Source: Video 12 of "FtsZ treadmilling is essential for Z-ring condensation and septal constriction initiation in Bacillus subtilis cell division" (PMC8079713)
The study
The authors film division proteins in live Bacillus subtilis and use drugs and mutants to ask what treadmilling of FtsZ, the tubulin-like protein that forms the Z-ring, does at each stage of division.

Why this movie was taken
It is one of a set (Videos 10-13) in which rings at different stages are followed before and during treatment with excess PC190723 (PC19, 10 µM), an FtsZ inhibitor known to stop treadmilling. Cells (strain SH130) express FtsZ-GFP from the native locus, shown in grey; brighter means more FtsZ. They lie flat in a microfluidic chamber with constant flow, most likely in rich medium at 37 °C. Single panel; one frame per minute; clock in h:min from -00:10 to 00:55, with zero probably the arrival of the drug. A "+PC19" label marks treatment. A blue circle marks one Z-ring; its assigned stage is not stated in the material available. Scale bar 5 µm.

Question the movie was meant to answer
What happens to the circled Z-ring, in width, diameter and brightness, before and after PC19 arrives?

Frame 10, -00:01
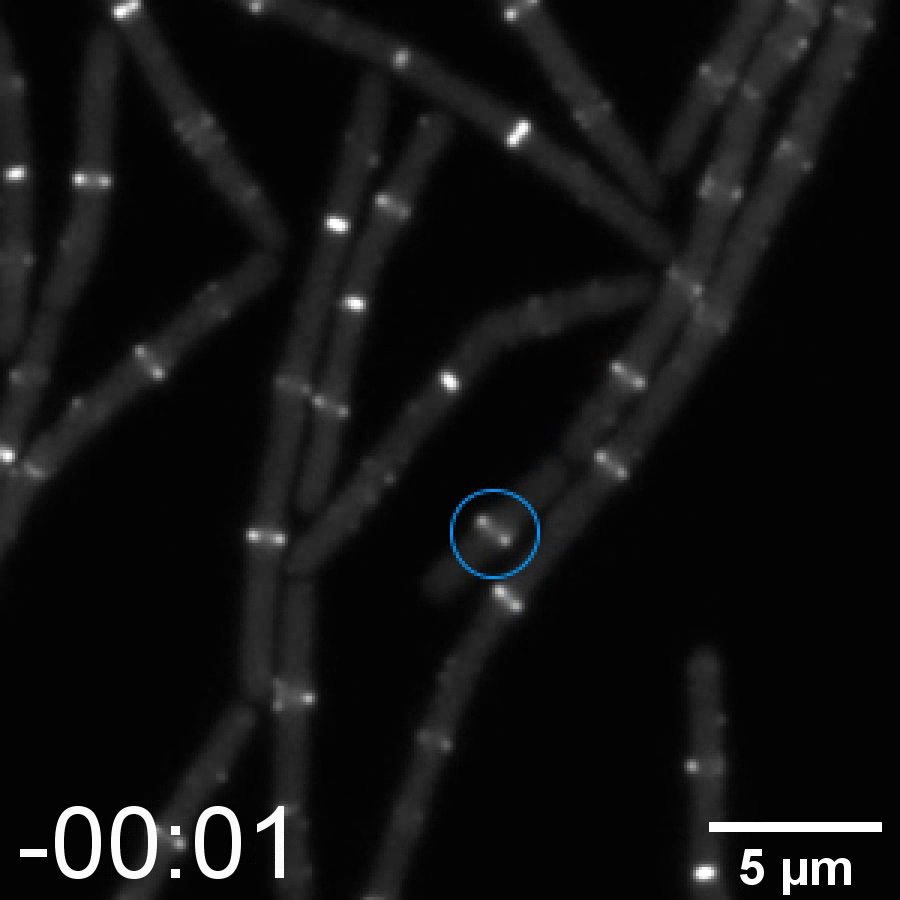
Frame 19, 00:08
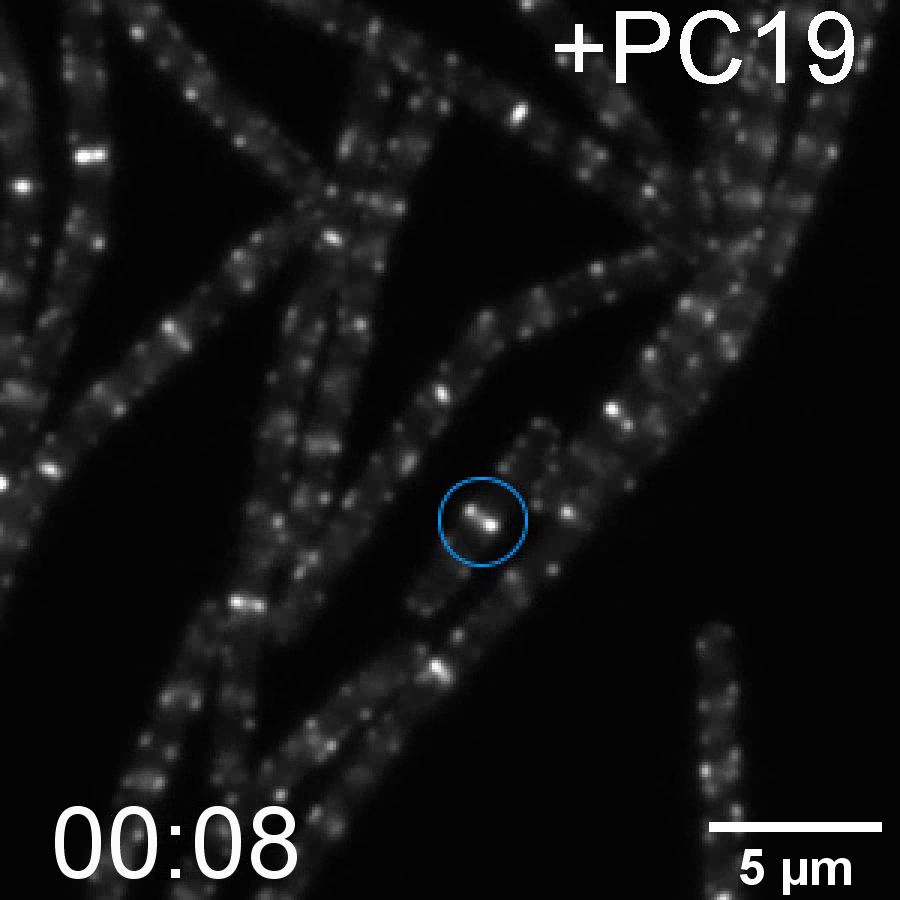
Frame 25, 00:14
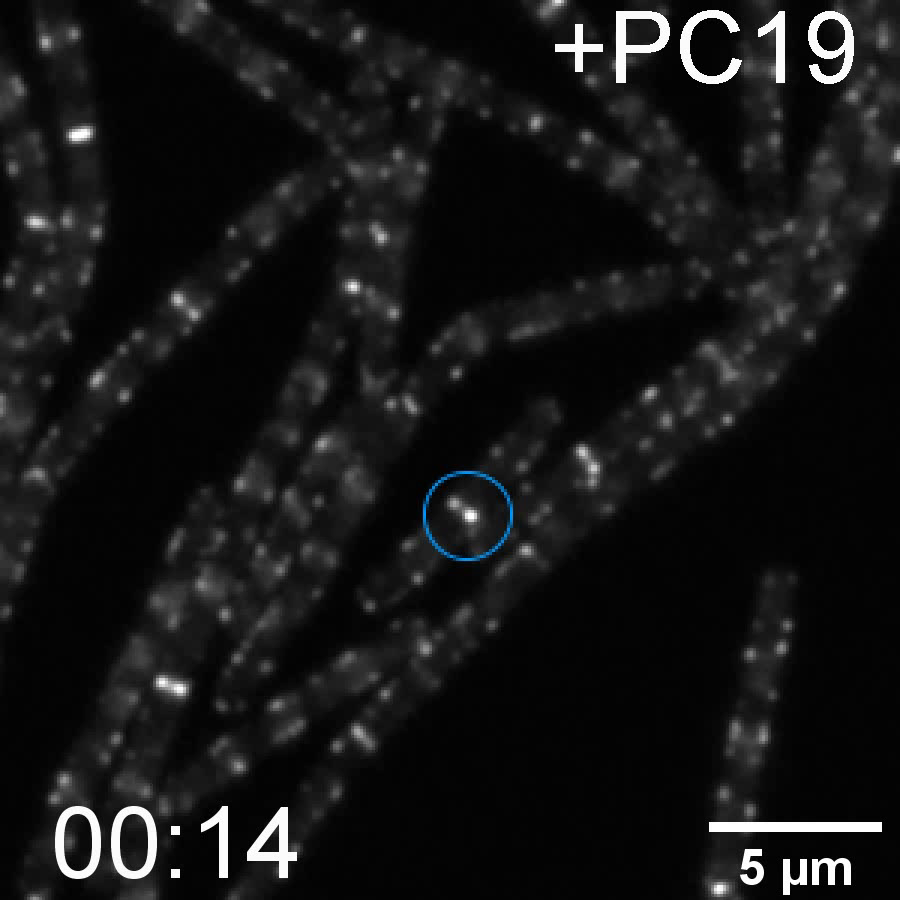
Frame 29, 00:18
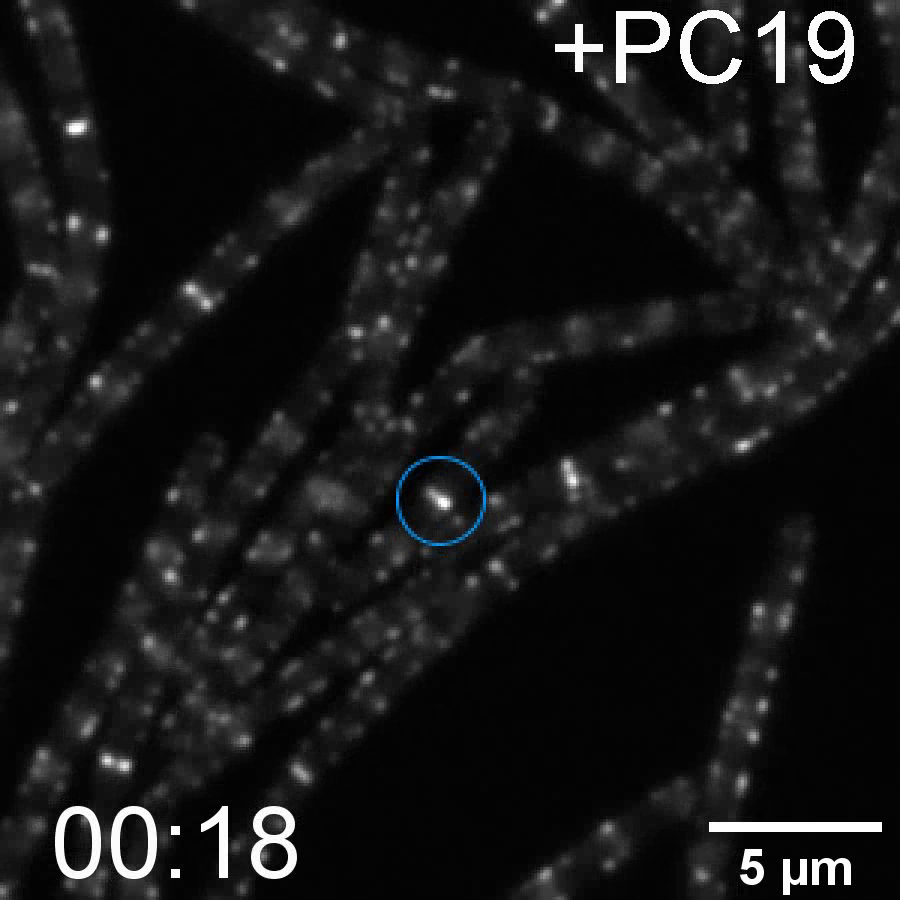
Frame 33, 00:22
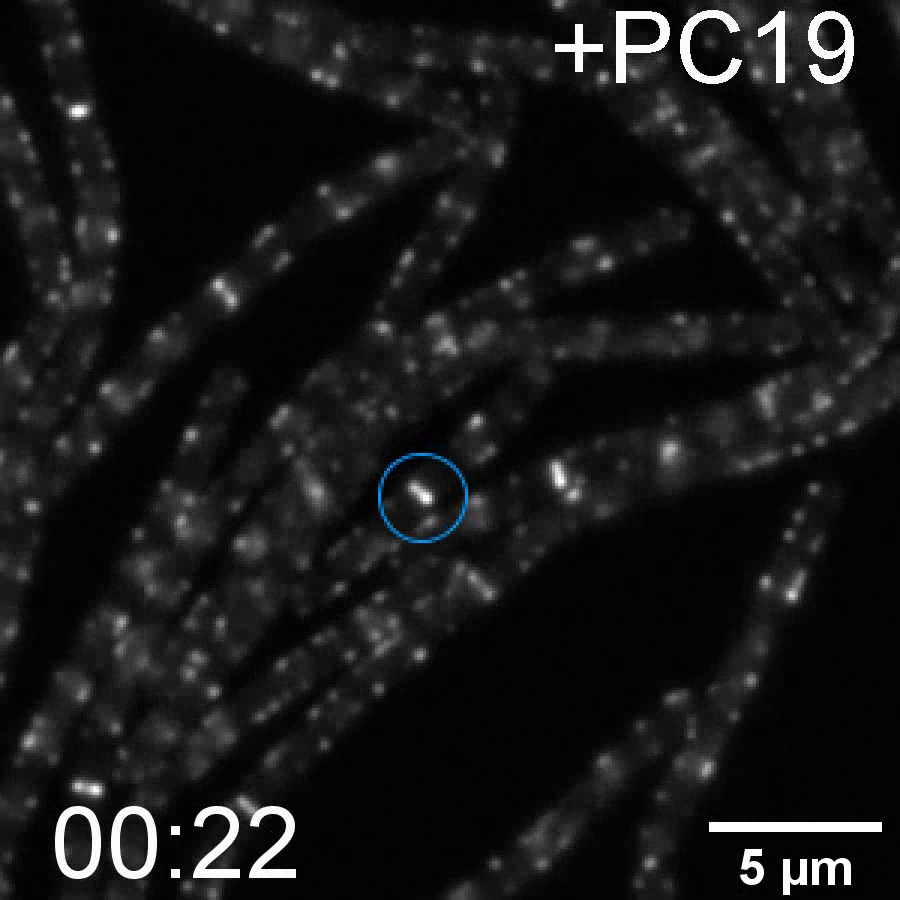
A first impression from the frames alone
Two similar-looking condensed rings take opposite fates: one shrinks to a focus by 00:08, the other constricts and clears by about 00:47. Frames: both are full-width bands at -00:01 to 00:01 under the same flow. The one nearer the circled cell shrinks to an off-centre focus from 00:03, while the other brightens, shortens to a bar and loses FtsZ at 00:45-00:47. Ring width therefore does not predict survival. Inference: a hidden commitment step, probably arrival or activation of septal wall synthesis, separates visually similar rings; ring FtsZ content at drug arrival is another possible predictor.

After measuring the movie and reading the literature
Look-alike division rings meet different fates under drug
In two of two measured pairs, neighbouring bacterial division rings that looked the same when the drug arrived behaved differently afterwards, one narrowing and the other not closing; the paper already reports this split and links it to whether the wall-building enzyme PBP2B had arrived.

The cause proposed by the first reader cannot be tested in this movie, which has no synthase channel. What can be tested is whether look-alike rings diverge, and in 2 of 2 pairs I measured they did. Both pairs were chosen knowing the outcome, so this shows that it happens, not how often.

In the main movie, two rings in adjacent filaments were near twins when PC19 arrived: full cell width (1012 and 954 nm), equally thin (366 and 368 nm) and with equal FtsZ (31 and 27). Ring B gained FtsZ, shortened to about 560 nm by +34-37 min and was a dim spot at +46 min. Ring A lost its lower edge and was an off-centre focus by +4 to +8 min. B was briefly one-sided too (+3 min), so early asymmetry alone does not mark failure.

In Video 11, the circled ring and a neighbour held 41.3 and 41.2 units at -2 min. The neighbour narrowed from 983 to 607 nm by +40 min, while the circled ring was still 954 nm at +42 min. Its automatic fit failed at several times, and the neighbour's final clearance was not seen. In both pairs the ring that narrowed was already two to three display pixels narrower at drug arrival, so a slight head start cannot be excluded.

The stated fate of A is incomplete. A faint arm remains, a second edge spot returns at +17 min, and a transverse band is back at +20 to +27 min before shrinking again. Windows slid along the same cell never reached the on-site signal, though late overlap by stacked cells is possible. This was seen in 1 of 4 measured rings. Supplementary Fig. 13a shows the same focus, band, focus sequence in a ring the authors class as nascent.

The divergence and its explanation are the paper's own result. Figure 3a shows mature rings of both fates, 71% of 56 mature rings were blocked, and PBP2B at drug arrival predicts fate. FtsZ content, the other predictor the reader proposed, is only weakly correlated (Supplementary Fig. 19b). Silber et al. found the same PBP2B rule by depleting FtsZ (PMC7921118).

Assigning PBP2B to B and not to A is inference from that population. What is left as new is one condensed ring whose FtsZ withdrew and re-spread, most plainly read as drug-stabilised filaments rearranging. The finding is sound and already published, so it scores low.

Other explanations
1. FtsZ content at drug arrival alone sets fate: the members of both pairs match at t=0, and in the population it is only a weak correlate, though high-FtsZ rings do constrict more often (about 80% vs 45%, read from the Supp. Fig. 19b inset). In both pairs the ring that narrows has more FtsZ by t+2, after the drug. About 8% as sole cause.
2. Ring age or slight undetected constriction in the rings that narrow: in both pairs that ring is slightly narrower at t=0 (954 vs 1012 nm; 983 vs 1069 nm), two to three display pixels, and in Video 11 also thinner (341 vs 380 nm). This counts against a perfect match and cannot be excluded; it overlaps with the synthase explanation. About 25% as a contributor.
3. Overlap or tracking error for A's return: 1-min continuity and off-site controls argue against, but cells stack after ~t+25. About 20%.
4. Tilt or focus change in A: B and the circled ring keep two edges in the same field; A's own tilt is untested. About 10%.

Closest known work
PMC8079713 (source, opened): nearest. Same strain, drug, split of mature rings and PBP2B marker; Supp. Fig. 13a also displays a focus-then-band-then-focus ring. What is left: that sequence in a ring already condensed at drug arrival, n=1, and nobody has counted or explained it.
PMC7921118 (opened): ADEP depletion of the FtsZ pool in B. subtilis; early rings disintegrate, rings with PBP2b finish. Same rule, different perturbation.
PMC10994846 (opened): S. aureus; PC190723 blocks new septa, not ongoing ones. Same rule, another species.
PMC5045927 (opened): PC190723 gives many foci and cells lacking Z-rings in B. subtilis; no per-ring history in the passages read.

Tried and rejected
'Ring A is lost': rejected; its site stays above all off-site windows and a band returns. FtsZ content or thickness separating the pairs at t=0: content rejected in both pairs; thickness rejected in the main pair, not in Video 11 (341 vs 380 nm). The pre-drug dip in both rings was put down to focus or the medium switch, not biology. A's re-spreading as an undescribed pattern: largely rejected after opening Supp. Fig. 13. Counting every ring in the field was not attempted, because foci and stacking defeat tracking.

